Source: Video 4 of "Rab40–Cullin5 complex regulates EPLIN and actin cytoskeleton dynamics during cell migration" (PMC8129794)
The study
The authors work with MDA-MB-231 human breast cancer cells. Rab40b is a small GTPase with a SOCS box, a motif that can recruit the ubiquitin ligase scaffold Cullin5. They ask what this pairing does in cell movement, the actin cytoskeleton and adhesion to the substrate.

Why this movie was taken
It is the mutant half of a pair; Video 3 shows control MDA-MB-231 cells. The cells here stably express FLAG-Rab40b-4A, in which the LPLP motif of the SOCS box is changed to AAAA to disrupt Cullin5 binding. They were transfected with GFP-paxillin (green, marks focal adhesions) and stained with SiR-actin (red, filamentous actin), so cells without green may be untransfected. Cells sit on a collagen-coated glass-bottom dish, in minimal medium overnight and then full growth medium from 1 h before imaging. Single panel, two colours merged, Zeiss LSM 880, one image every 4 min for 280 min (70 frames). No clock or scale bar is visible in the first and last frames.

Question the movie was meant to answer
How do focal adhesions behave over time in these cells: where are they, how long does each last, and how do they relate to the actin?

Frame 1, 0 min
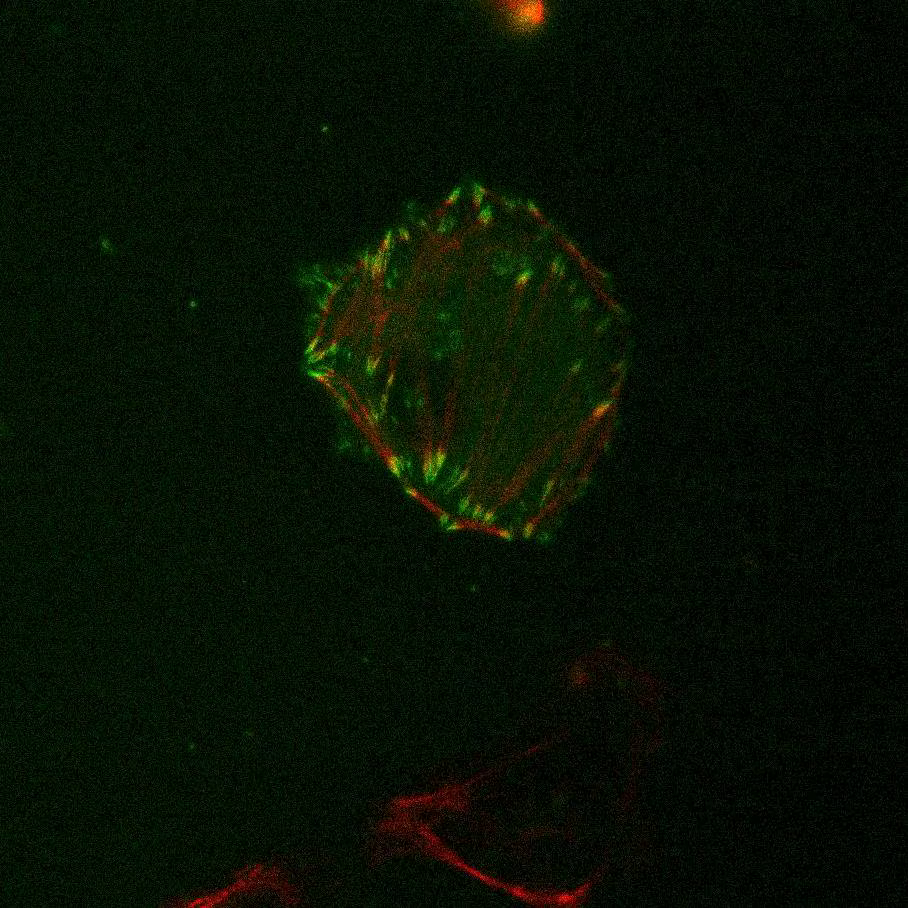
The cell in the middle is anchored to collagen and pulling on it from all sides. In such cells, integrins bind the matrix and recruit paxillin and other adaptors that link them to actin. New adhesions form under protrusions, and some mature as myosin II tension builds, while migration also requires old ones to be taken apart. Rab40b-4A should disrupt recruitment of Cullin5, so the experiment asks whether losing that ubiquitin-ligase link alters where adhesions form, how long they last and how they connect to actin.

At this moment the cell is well spread and polygonal, with no single dominant front. Elongated paxillin plaques ring most of its margin, and others lie well inside it. Many cap the ends of straight stress fibres crossing the cell, as expected of load-bearing adhesions, while thick actin bundles run along the edge between adhesion-rich corners. At one flank, fine paxillin-positive structures extend beyond the actin bundle where SiR-actin is weak, probably young adhesions under a small protrusion. The neighbouring cells have actin bundles but little or no GFP-paxillin, so they are probably untransfected and cannot report on adhesions. One frame cannot give adhesion lifetimes, and without the control it cannot show that this layout is due to the mutation.

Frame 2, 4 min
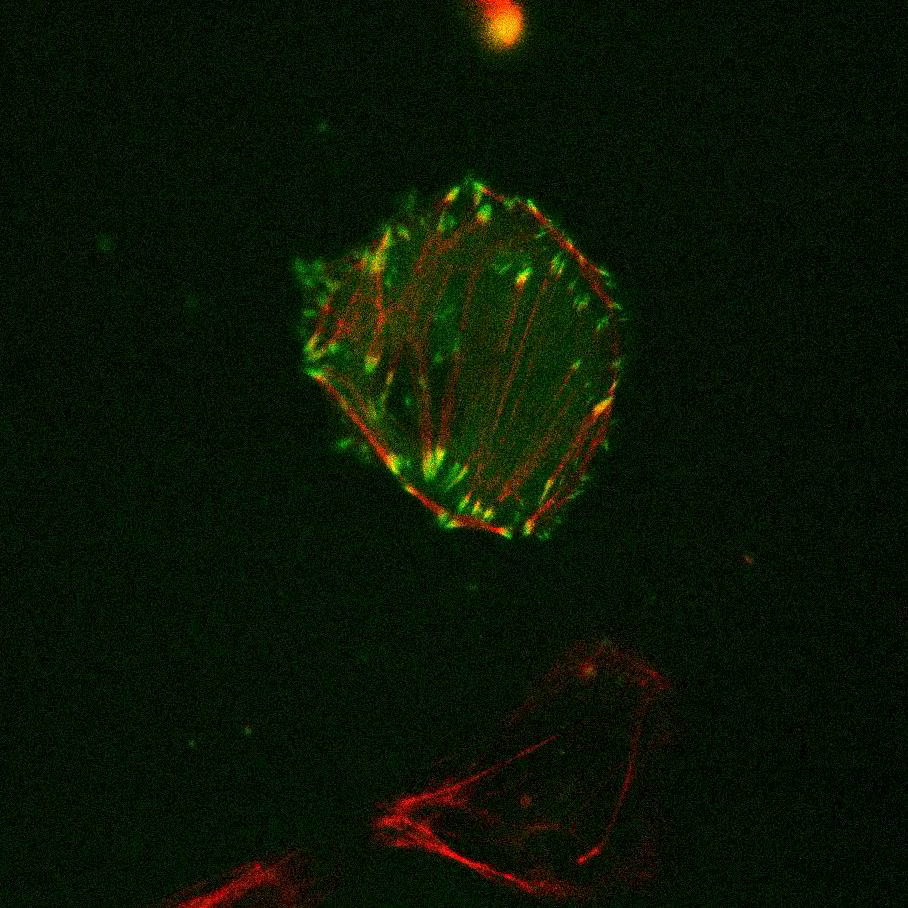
The cell holds its grip over these 4 minutes: most of the large paxillin plaques, at the margin and beneath the cell body, are still in place and still cap the same stress fibres. For adhesions under load, one interval is short, as those in other migrating cells often last tens of minutes, so this persistence cannot yet be credited to Rab40b-4A. Paxillin and SiR-actin both look brighter and sharper throughout the cell, which fits a better focus on the ventral surface more than simultaneous growth of every adhesion and fibre.

Turnover is more likely at the edge. At the flank protrusion, the fine paxillin structures have rearranged into short patches reaching slightly farther out, with little actin bundling behind them, probably young adhesions being tested on the collagen. The opposite margin sits slightly farther in, perhaps a small retraction. One untransfected neighbour now shows a distinct actin bundle along one side, either reorganised or newly in focus.

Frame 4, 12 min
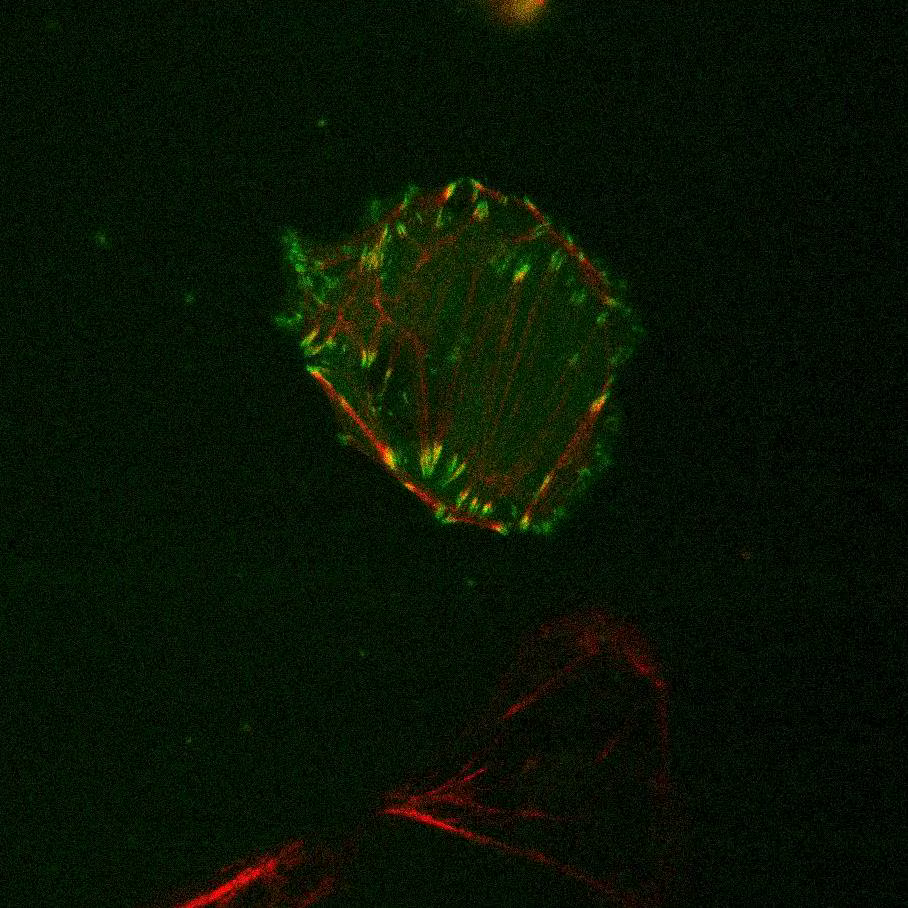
The cell is now extending its edge on two opposite flanks while its older anchors stay put, so protrusion and grip are running in parallel without a single front. The first flank protrusion has pushed out and broadened, tipped by small paxillin patches. On the opposite side, where I suggested a small retraction, the edge has advanced since 8 min as a scalloped fringe of faint paxillin patches beyond the actin bundle. Weak SiR-actin there fits thin lamellipodia, probably built by branched actin, with nascent adhesions not yet under much load.

The large inner and basal plaques have kept their positions for at least 8 minutes. Their actin is less constant: near the first protrusion, fibres have become a kinked network and one now curves, suggesting tension is being redistributed. Many central fibres look fainter, which could be partial disassembly or a slight focus change.

The untransfected neighbour's inner actin bundle has shortened and almost gone, as its near edge advances toward this cell.

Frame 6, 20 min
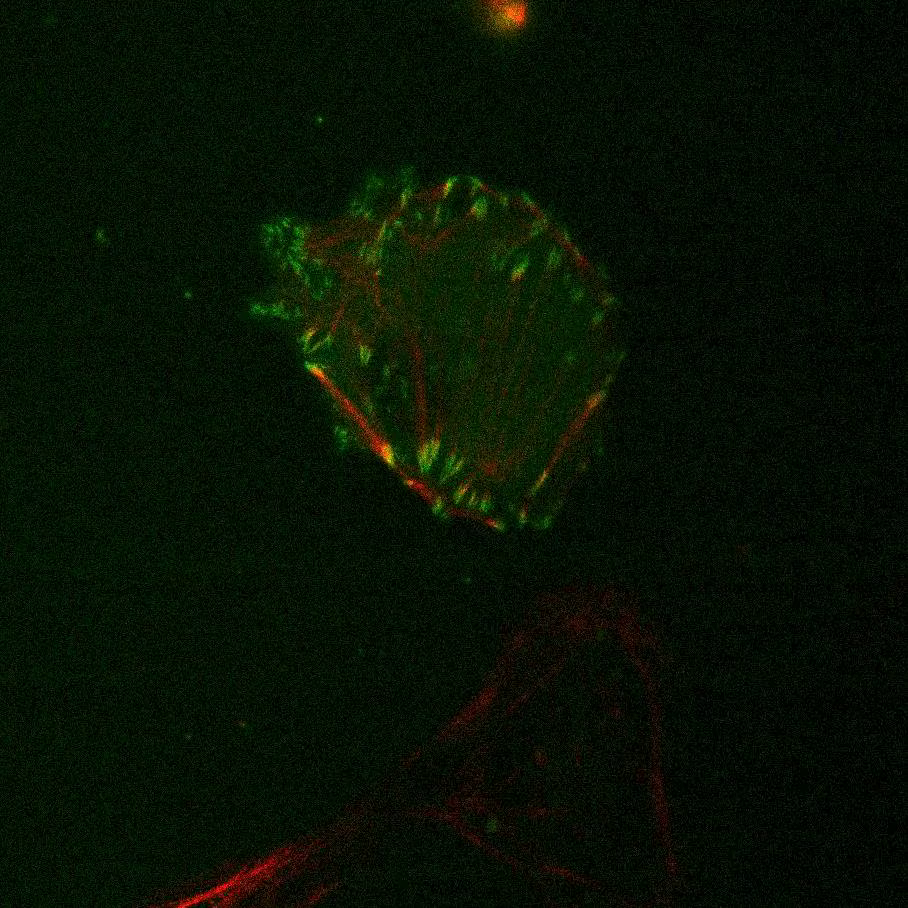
The cell is becoming lopsided: one front keeps advancing while the opposite one fails. The first flank protrusion has pushed farther out as two lobes, one filled with a cluster of small paxillin patches, and paxillin-positive edge has also extended past the actin bundle just beside it. Across the cell, the scalloped fringe faded by 16 min and is nearly gone by 20 min, with part of the edge drawn back. Its patches, visible for only about 8 minutes, probably disassembled before coupling to enough actin to mature.

The large plaques at the base and many inner ones remain, now for about 20 minutes, so long- and short-lived adhesions coexist in this mutant cell. Behind the advancing front, the kinked actin network has loosened, while the fibre rooted in the basal plaques persists. General dimming exaggerates the loss of thinner fibres.

The untransfected neighbour has lost much of its converging actin fan as its concave edge filled in, probably by spreading.

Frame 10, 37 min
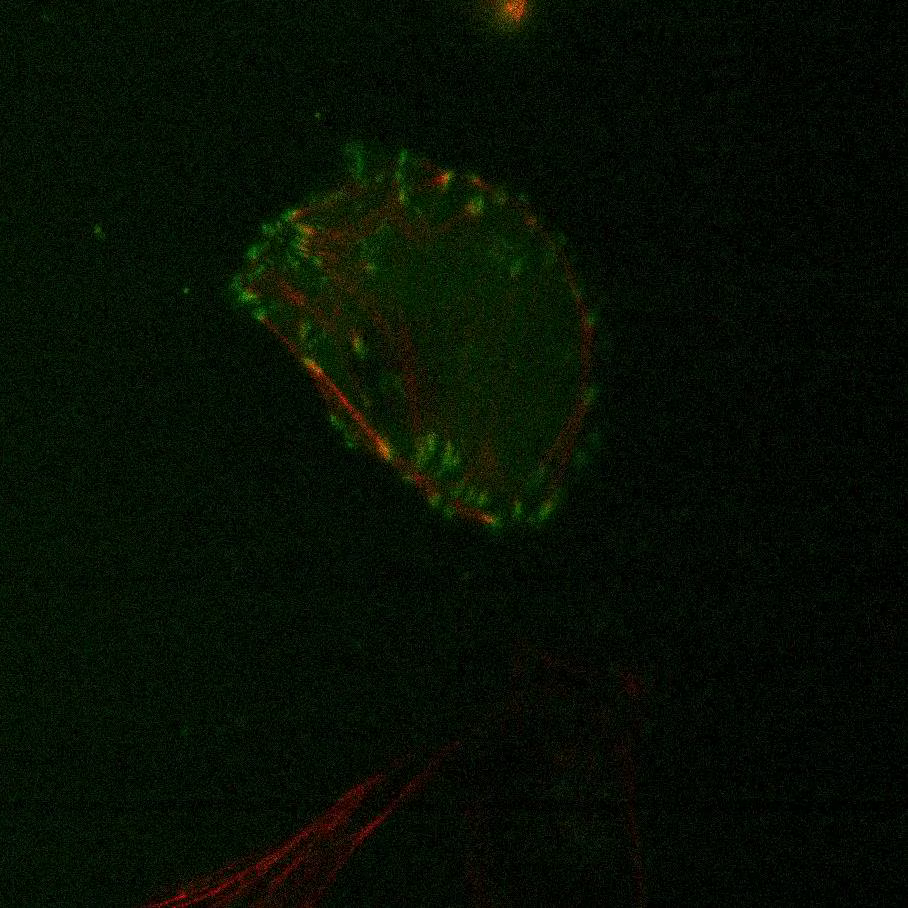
The cell is now polarising: its two front lobes have joined into one broad leading edge while the opposite side draws in. The gap between the lobes fills by about 28-32 min, and paxillin patches then line a smoother rim. Some patches at the inner side of the front now sit at the ends of actin fibres, so part of this young group is probably coming under myosin-driven tension. A thin actin cable also links the old flank bundle to the new front.

Across the cell, the straight edge bundle gives way to a curved actin arc, and the inner plaques on that side fade as the margin retreats. Weaker anchorage may allow this retraction, although focus loss or bleaching exaggerates the fading of central stress fibres. The basal plaques have stayed put for about 37 minutes, so rear release is local.

The untransfected neighbour briefly gathers actin at its tip at 24 min, then its visible edge falls back, so its earlier spreading was not sustained.

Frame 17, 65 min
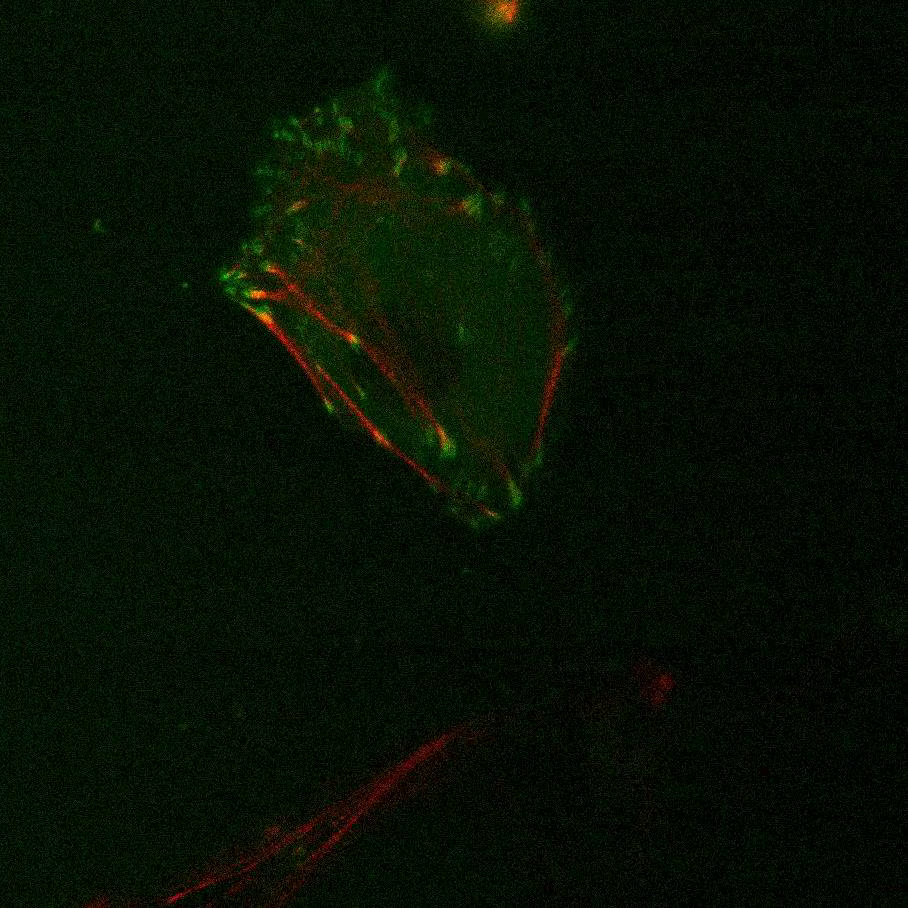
The cell is concentrating protrusion at one part of its front while its older anchors take on more organised tension. From about 41-45 min a new lobe pushes out steadily, filling with small paxillin patches but little bundled actin, probably nascent adhesions in a branched-actin lamellipodium. The adjacent corner, part of the broad front I described at 37 min, advances little and becomes an anchor where stress fibres converge.

The diffuse inner actin has condensed into thick fibres running from that corner through a nearly stationary inner plaque to the basal plaques. Sharper focus at 49 min may exaggerate the gain, but the alignment persists, suggesting myosin-driven bundling. The basal plaques are now remodelling: the one capping the fibre stays prominent as several neighbours fade. Load may favour its persistence. The retreating flank loses paxillin patches and its actin arc partly straightens, while the base narrows, so rear release continues in this mutant cell.

The untransfected neighbour strengthens its edge bundle, then collapses it to a small actin spot between 61 and 65 min, consistent with retraction.

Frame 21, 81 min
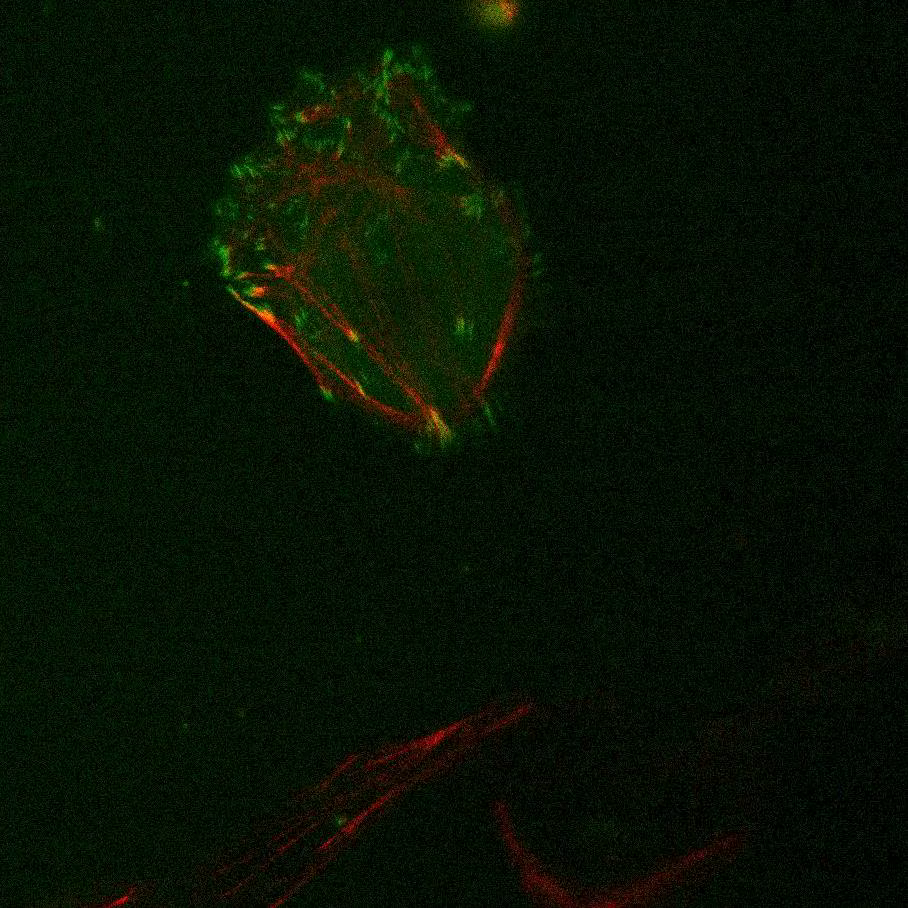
The cell is pulling in its rear while the front keeps gaining ground. From about 69 min the base shortens and its outermost paxillin plaques disappear, leaving the plaque that caps the thick stress fibre as the new rear tip. That plaque has barely moved, and the flank edge bundle now bends to converge on it. The rear therefore releases its outer adhesions while retaining a loaded one, which fits my suggestion that tension favours persistence, though only by correlation. The retreating flank moves inward as its edge actin thickens, consistent with myosin-driven contraction.

At the front, new paxillin patches appear farther out on both the lobe and the side toward the anchoring corner. Short actin bundles now reach some of them, and a transverse arc strengthens behind, so part of this young group is probably coupling to contractile actin. One large inner plaque, where the retreating flank meets the front, loses the actin that ended on it but keeps paxillin, suggesting uncoupling while the adhesion itself persists.

Below, a tapered fan of untransfected actin bundles, present beside the neighbour since about 24 min, lengthens slightly. It did not take part in the neighbour's collapse and may belong to a second cell.

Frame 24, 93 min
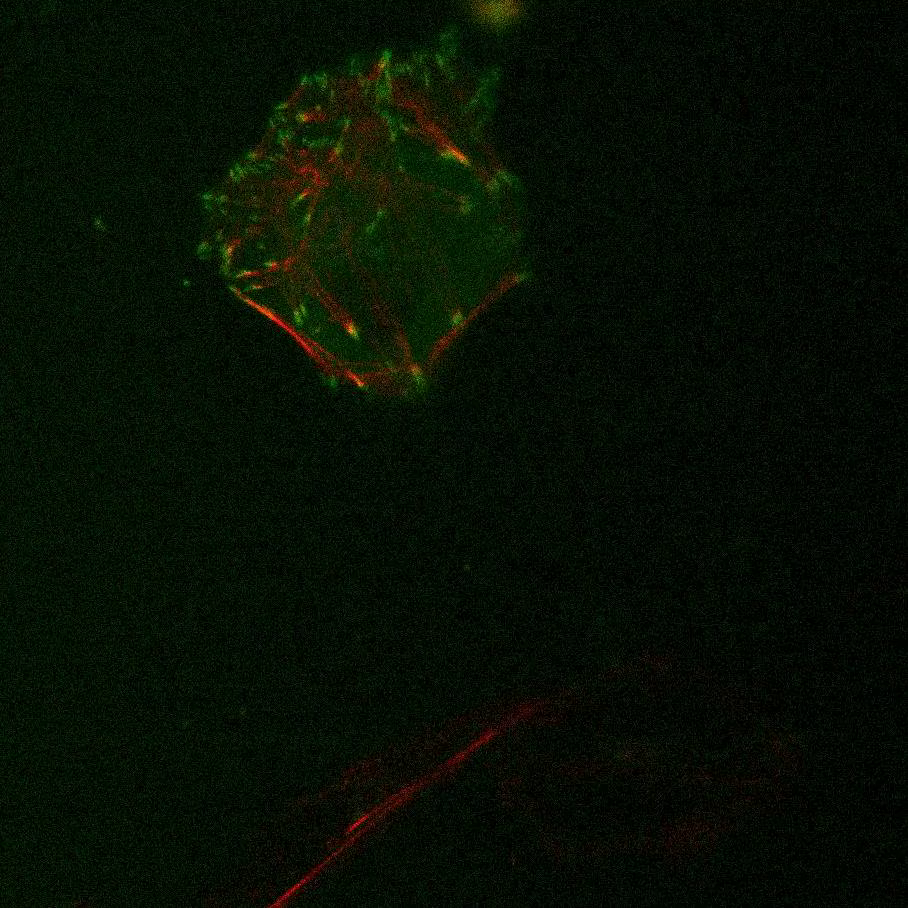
The rear anchor is now giving way. The paxillin plaque at the rear tip, which I had thought tension might favour, slides steadily inward and weakens, probably as its integrin grip slips or it loses its outer end and rebuilds inward. Load alone therefore does not explain persistence. The thick fibre fades beyond the nearly stationary inner plaque, which now caps its end, so load has probably shifted forward.

The retreating flank sweeps inward until its actin bundle, now strung from a flank corner to the rear tip, reaches an inner plaque nearer the rear, which has so far held its place. The larger plaque that lost its actin, where this flank meets the front, also stays put: its paxillin is dimmer but present about 16 minutes later, and little actin ends on it. Uncoupling has therefore not led promptly to disassembly.

The front keeps adding paxillin patches on both sides, including a weakly actin-stained lobe beside a thickening stress fibre. Behind it, the transverse arc breaks into kinked clusters. The untransfected fan narrows to essentially one bundle.

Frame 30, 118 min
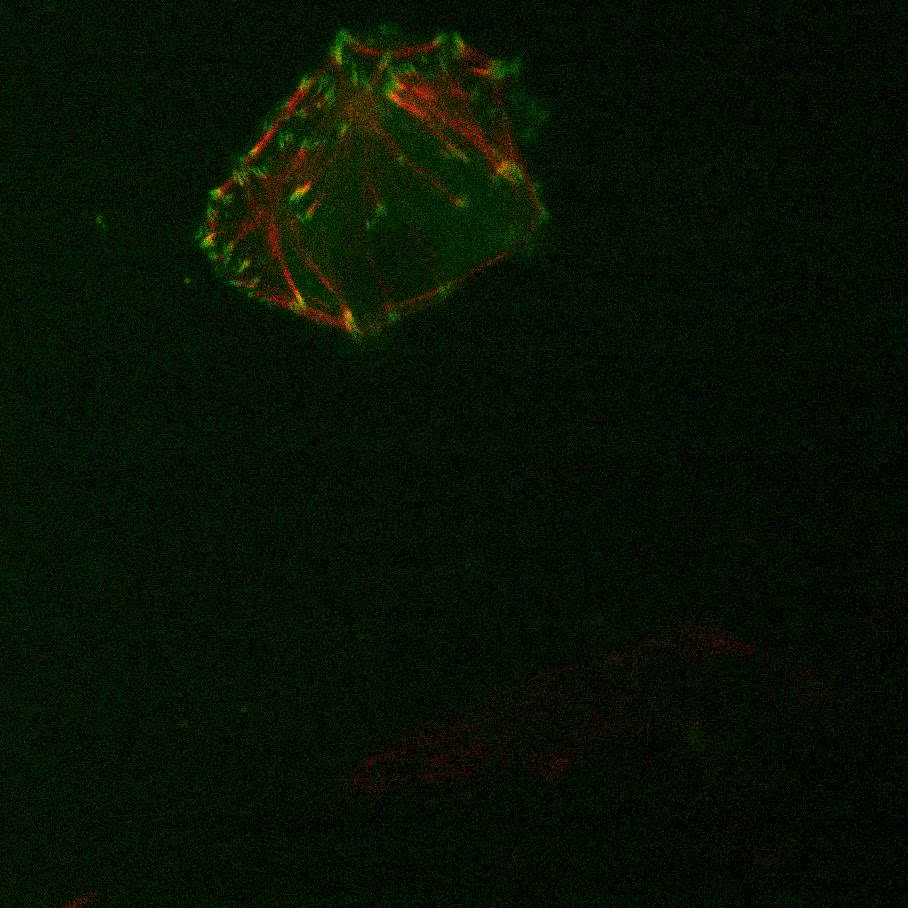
The cell is advancing its rear by handing grip to plaques already laid down inside it. The former rear-tip plaque keeps sliding and fades, while the outer adhesions of the base disappear. By 114-118 min the base has drawn in to the inner plaque that caps the thick fibre, making it the new rear tip; that plaque has crept inward much less than the base. A second inner plaque nearby also barely moves as its fibre thickens, supporting the idea that load shifted forward.

The plaque the edge bundle reached at 93 min now slides inward with that bundle and dims, probably as its integrin clutch slips. The plaque that had lost its actin does the opposite: from 97 min a fibre ends on it again, its paxillin recovers and it stays put, so uncoupling was reversible. Adhesions in this mutant therefore differ locally in whether they hold, slide, disassemble or recouple.

At 97 min a bright fluorescent body that had hovered off the front is carried onto it and is no longer distinct by 101 min. Beside it, actin thickens into a broad bundle between paxillin plaques; contact may have prompted this, but the link is only timing. Actin bundles also line the front edge, with a concave arc at the far end, suggesting contraction is replacing protrusion there. The retreating flank's forward corner pushes out faint paxillin at 101-110 min, then gains an actin border. The untransfected bundle retracts and disassembles.

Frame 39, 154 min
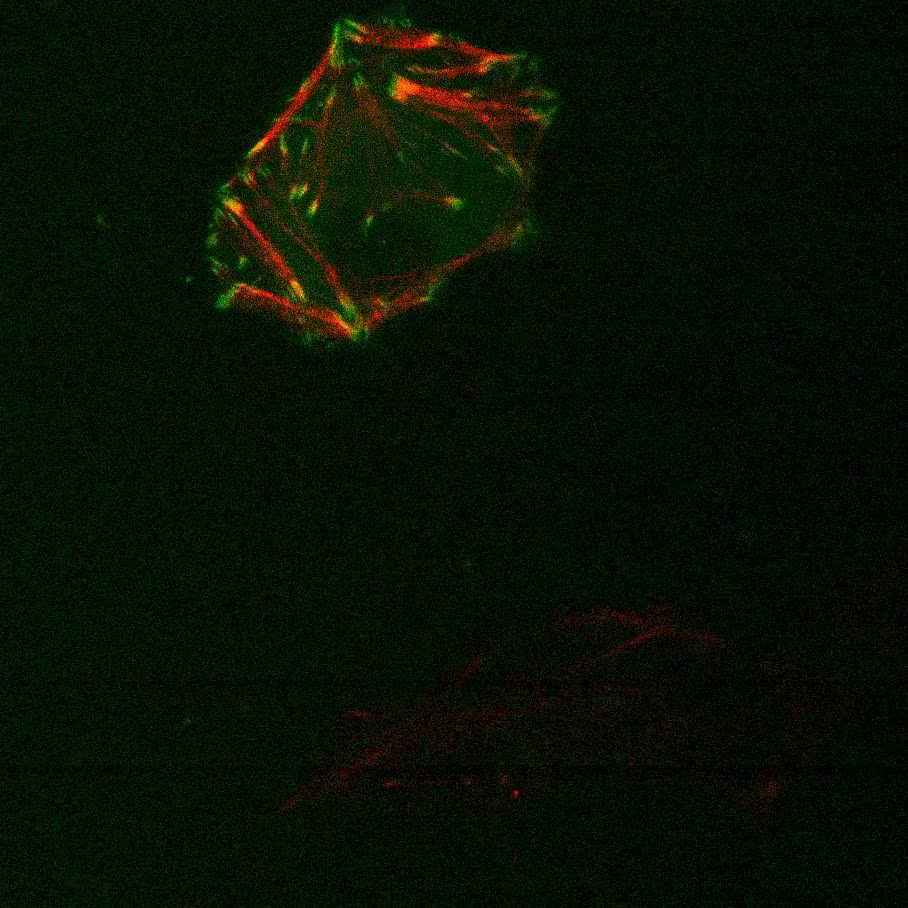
The cell trades advance for contractile grip, so migration stalls. The front lobe stops gaining ground and thins out its small paxillin patches. From about 138 min a single thick stress fibre spans it, with paxillin plaques at both ends, one of them an inner plaque that has stayed put. Edge fragments merge into straighter bundles between corner adhesions, so myosin II is probably gathering loose actin into cables. At the far end of the front, fine paxillin still protrudes past the arc, so contraction has not fully replaced protrusion there.

The rear tip barely moves over these 36 minutes, so the handover I described has paused. Faint paxillin beside it at 142-146 min has mostly gone by 154 min, probably a failed protrusion.

The retreating flank's corner still draws in. Nearby, a large plaque shrinks as its fibres swing to newer adhesions at the forward corner, while several other inner plaques persist. Here lost load accompanies disassembly, though which comes first is unclear.

The untransfected neighbour extends a tapered process, briefly gathers one long bundle, then splits it.

